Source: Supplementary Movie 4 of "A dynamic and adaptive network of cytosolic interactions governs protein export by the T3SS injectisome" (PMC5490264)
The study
The authors use live fluorescence microscopy, pull-downs and fluorescence correlation spectroscopy in Yersinia enterocolitica to study four soluble proteins (YscK, YscQ, YscL, YscN) that act at the cytosolic side of the injectisome, the needle machine that exports effector proteins.

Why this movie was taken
It belongs to a set of six in which EGFP-YscQ or EGFP-YscL was filmed with exposures of 100, 40 or 15 ms. This one shows EGFP-YscL at 100 ms exposure, one frame every 180 ms; the file has 16 frames, so about 2.7 s in all. YscL is a regulator of the secretion ATPase YscN. The single grey channel is EGFP fluorescence, bright where tagged YscL is. The fusion replaces the native gene on the virulence plasmid. The crop is very small (30 by 43 pixels); no scale bar or clock is visible in the frames supplied. The calcium condition and any further mutation are not stated for this movie.

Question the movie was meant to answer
At this exposure time, where is the EGFP-YscL signal in the bacterium, and does its distribution change from frame to frame?

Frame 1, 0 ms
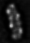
EGFP-YscL in this *Yersinia* cell is split between membrane-associated clusters and a fainter pool in the cell interior. About seven or eight foci line both flanks and sit near both poles, as expected if YscL is docked beneath injectisomes. These machines span both bacterial membranes and carry an external needle through which effectors pass into a host cell. On the cytosolic side, YscK and YscQ form pods below the membrane rings, and YscL links YscQ to the hexameric ATPase YscN, whose activity it regulates. Structural work on related injectisomes shows six such pods, with YscL-family dimers as spokes to a central ATPase. Together these proteins are thought to receive chaperone-bound cargo and prepare it for export.

Foci differ in brightness, probably because some contain several injectisomes closer together than the microscope can resolve, or because they lie at different depths; unequal YscL occupancy is also possible. The dim interior signal probably includes unbound YscL, alone or complexed with its partners, though out-of-focus light contributes. A 100 ms exposure blurs freely diffusing protein while anchored protein stays sharp. The following frames test whether these sites hold their place and signal over seconds; one frame cannot show exchange or secretion activity.

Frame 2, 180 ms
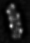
The injectisome-associated YscL holds its place, while the weaker signal around it changes no more than photon noise could explain. The EGFP-YscL clusters along both flanks stay at the same membrane sites after 180 ms, as expected if they are docked on machines anchored through both membranes and the cell wall. Between them, a faint band now reaches inward from one mid-flank cluster, and the extension beside the cluster opposite has weakened. In other work on this species, mobile YscL complexes diffused at about 1.3 and 3.1 µm²/s (PMC9769973), so a free complex would cross much of a cell width within one 100 ms exposure. A freely mixing pool should record as a smooth haze, so a narrow band is more likely noise, or perhaps complexes slowed for a moment.

The brightest cluster gains about a fifth while one near a pole dims by about a quarter. Subunit turnover is probably not the cause: injectisome-bound YscQ exchanged with a half-time of about 68 s in secreting *Yersinia* and 134 s in non-secreting cells (PMC4295842). Slight focus changes or photon noise fit better; if the polar signal recovers, its dimming was probably a fluctuation.

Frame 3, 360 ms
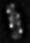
The docked YscL stays put, and the weak mid-cell signal persists instead of clearing. The faint band that reached inward from the mid-flank cluster has lost its crisp outline, yet the interior between the two mid-flank clusters is as bright as it was at 180 ms. Weak signal now also runs along that flank to the brightest cluster, and the interior between the two brightest clusters has fallen to about half. Drifting YscL complexes could redistribute this fast, but they would blur during a 100 ms exposure, so a local loss this sharp may be photon noise.

The flank clusters keep their sites and the brightest barely changes, while the next brightest, on the opposite flank, gains signal and one pole's cluster dims. The cell as a whole has lost about 4% since the start, probably by bleaching, but opposite changes at single sites need something more: fluctuation, slight tilt or local complexes. Neither pole shows clear recovery, so the earlier dimming stays unexplained. At the other pole, two weak concentrations have merged into a diffuse patch, probably out-of-focus injectisomes on the curved cap, mobile YscL, or noise.

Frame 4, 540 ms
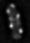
The EGFP-YscL sites all stay docked as far as this frame can show, but the weaker ones fluctuate strongly. On the flank opposite the brightest cluster, a compact focus loses about a third of its signal within one frame and becomes a broad, dim patch, though a faint peak remains at the same site. Its neighbour on the same flank brightens. Direct transfer of YscL between them cannot be inferred, and loss of bound YscL this fast would not fit the minute-scale exchange measured for YscQ. A site holding few EGFPs would flicker like this through photon noise, blinking or a slight slip from focus, without any YscL leaving; mobile complexes lingering near the membrane are a weaker alternative. A docked site should sharpen again in the same place.

The weak signal leading to the brightest cluster thins, a change also small enough to be noise. The compact polar cluster regains signal, so its fading at 360 ms was probably fluctuation rather than bleaching.

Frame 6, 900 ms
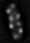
The weaker flank site looks docked. On the flank opposite the brightest cluster, the broad patch gathers over two frames into a compact focus, at the place where one dimmed at 540 ms. Return to that site favours a dim injectisome whose few EGFPs fluctuated or slipped from focus, though chance revisiting by mobile complexes remains possible.

On the other flank, the mid-cell YscL signal first spreads into a strip along the membrane, then becomes compact again. Noise blurring two dim neighbours would do this, as might slow complexes passing beside a docked site.

The brightest cluster, the upper cluster on the opposite flank and the compact polar cluster all dim. The whole cell has lost about 8% of its signal since the start, so bleaching contributes. But the brightest cluster drops by about 14% in the last frame alone, and the weak focus and the opposite pole gain at the same time, so focus shifts or fluctuations must act too. The bright clusters still keep their sites.

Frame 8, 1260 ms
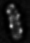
Docked YscL persists at the brighter sites while weaker signal around it keeps fluctuating. The brighter flank clusters keep their membrane positions through 1.26 s. The brightest, which had dimmed by 900 ms, rebounds sharply within one frame and mostly keeps the gain. Flicker, refocusing or photon noise explain a reversible change better than minute-scale exchange. The bright cluster across the cell stretches along the membrane, perhaps as the balance shifts between unresolved injectisomes.

The mid-cell focus on the brightest cluster's flank spreads along the membrane and inward, while the one opposite fades but stays in place, as a dim docked site would. At the pole nearer the bright clusters, a compact patch disperses through the cap within 180 ms, then partly regathers. Noise over poorly focused injectisomes could produce this, and mobile YscL may contribute; the movie cannot separate them. The opposite polar cluster brightens and broadens. Slow bleaching does run under all this, with the whole cell about 8% dimmer than at the start, but these ups and downs at single sites ride on top of it.

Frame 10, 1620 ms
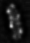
The docked YscL again outlasts the changes around it: the brighter flank clusters keep their membrane sites through 1.6 s. The cluster nearest the compact polar one softens, then sharpens and brightens within 180 ms, a reversible change too fast for the minute-scale exchange measured for YscQ.

The clearest change in the weaker YscL signal is along the brightest cluster's flank. A strip first joins that cluster to its mid-flank neighbour, then resolves into a compact mid-flank focus and a shoulder against the brightest cluster, with the stretch between them raised by about a quarter to a third in both frames. Free complexes diffusing at about 1.3 µm²/s or faster would blur over much of a cell width during 100 ms. Compact signal there, if not noise, therefore probably includes slower complexes or a dim injectisome; transfer between clusters is not shown.

The weak focus opposite nearly disappears and faintly returns in place, modestly favouring docking. At the pole nearer the bright clusters, the patch resolves into two spots that persist for two frames, perhaps poorly focused injectisomes on the cap, though noise remains possible.

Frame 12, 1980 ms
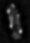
The docked YscL still marks fixed membrane sites after almost 2 s, but the signal at those sites keeps fluctuating. The brightest cluster dims over two successive frames, while the one across the cell rounds up, gains slightly and now outshines it. A field-wide bleaching step would not do this, although local bleaching, blinking, noise or slight tilt could.

Beside the dimming cluster, the mid-flank focus spreads along the membrane until a continuous strip joins the two. Signal on this stretch has now stayed raised since 1440 ms, about half a second. Most weak changes here last one frame, so this one is less easily dismissed as noise and is too long-lived for freely diffusing complexes. Dim injectisomes coming into focus, or YscL complexes held near the membrane, are possible; YscL leaving the brightest cluster is not shown.

The weak focus opposite brightens and sharpens, then disperses within 180 ms, leaving docking there unsettled. At the pole nearer the bright clusters, the two spots give way to a diffuse patch across the cap, so their two-frame persistence was weak evidence for docking.

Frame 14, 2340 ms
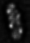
The brightest docked YscL site recovers without moving: the cluster that had dimmed by 1980 ms gains signal over both frames and again outshines the one across the cell, which dims slightly and lengthens along the membrane. Recovery in place argues against lasting bleaching or unbinding; refocusing, flicker or noise fit better.

The strip along that cluster's flank outlasts the first part of the recovery. It is still there at 2160 ms, then falls away within 180 ms, leaving a compact mid-flank focus and a weak inward trail. The raised signal thus lasted about 0.7 s from 1440 ms. The main recovery of the brightest cluster came while the strip was still bright, so it was not simply YscL moving from the strip into the cluster; dim sites blurred with slower complexes nearby remain possible.

A faint bridge joins the two flanks across mid-cell at 2160 ms, then weakens, within the range of noise. The weak focus opposite reappears near its earlier site, again modestly favouring docking. At the nearby pole, two spots form and then give way to one amid diffuse signal. The far polar cluster broadens toward its flank neighbour.

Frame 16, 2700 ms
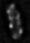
The docked YscL keeps its sites to the end of the movie, so injectisome anchoring holds over 2.7 s. If YscL exchanged like YscQ, only about 1–3% of the bound subunits would have been replaced in that time. The brightest cluster holds its place and the signal it regained, while the cluster across the cell broadens inward and then narrows again. The flank cluster beside the far pole lengthens along the membrane, then shrinks and dims within 180 ms. That is too fast for the minute-scale exchange measured for YscQ, so flicker, tilt or unresolved injectisomes fit better than unbinding.

The weaker signal thins. The strip beside the brightest cluster does not return at its earlier strength, showing only a slight link at 2520 ms, and the interior between the two mid-flank clusters darkens by about a third. The whole cell is now some 16% dimmer than at the start, as expected for gradual bleaching.

The weak focus opposite stays near its site in all three frames, strengthening the case for docking. A spot at the nearby pole also persists and sharpens, which modestly favours docked YscL there. None of this reveals secretion activity.

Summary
In *Yersinia*, injectisomes anchored through both membranes and the cell wall carry YscL on their cytosolic side, where it links YscQ to the ATPase YscN and regulates that enzyme. From 0 ms, EGFP-YscL appears as about seven or eight foci along both flanks and near the poles, over a weaker interior signal. The brighter foci keep their membrane sites through 2700 ms, as expected for docked YscL. Their signal still fluctuates: the brightest cluster dims by 1980 ms, then largely recovers in place by 2340 ms and holds to the end. Changes this fast and reversible fit noise, flicker or refocusing better than YscQ's exchange, whose half-time was 68 s in secreting and 134 s in non-secreting cells (PMC4295842). The cell loses about 16% of its signal, and all six main clusters end roughly 8–19% dimmer, so gradual bleaching underlies the fluctuations. The weaker signal also varies, through bands at 180 ms, polar patches at 360 and 1980 ms, and a flank strip from 1440 to 2160 ms. Most of these changes last a frame or two and are about as large as photon noise would make them.

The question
The movie answers this partly. Location is clear: at 100 ms exposure, EGFP-YscL is concentrated in membrane-associated foci, with weaker signal inside the cell, in every frame. The bright foci stay put (compare 0, 1260 and 2700 ms). Weak signal at mid-cell, along one flank and at one pole differs between frames (180, 360, 1980 ms), but this does not demonstrate movement. Frame-to-frame variance rises with brightness much as photon noise does, and for its brightness the interior varies only about 1.2 times as much as the docked foci (95% range 1.0–1.5). A mobile pool is well supported elsewhere, at about 1.3 and 3.1 µm²/s for YscL (PMC9769973), but 100 ms blurs such motion into haze. One cell without an immobile or unfused EGFP control cannot give diffusion rates. Shorter exposures blur less but record fewer photons; fluorescence correlation spectroscopy or single-particle tracking would test mobility better.

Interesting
First, the flank foci look roughly evenly spaced, about half a cell width apart, and staggered between the two sides (0, 1260 ms). Assembly might be spatially organised, but in the companion EGFP-YscL movies the spacing is irregular and some foci sit opposite each other, so chance is likely. Confidence is very low; measure spacing in 3D across many cells against random placement.

Second, a strip joins the brightest cluster to its mid-flank neighbour from 1440 to 2160 ms, most clearly at 1980 ms as that cluster dims, and is gone at 2340 ms. It is the weak change that lasts longest, about 0.7 s. YscL complexes might linger near the membrane, or dim injectisomes might come into focus. I am moderately sure it is more than one-frame noise, but unsure why it forms. Single-particle tracking beside a labelled membrane-ring protein, with a fixed-cell control, would distinguish these.

Third, the poles differ: one keeps a recognisable cluster while the other often shows a diffuse patch (360, 1980 ms), although a spot returns there by 2700 ms. Pole age might affect injectisome number, or the cell may be tilted. Confidence is low; follow known old and new poles through division with z-stacks.

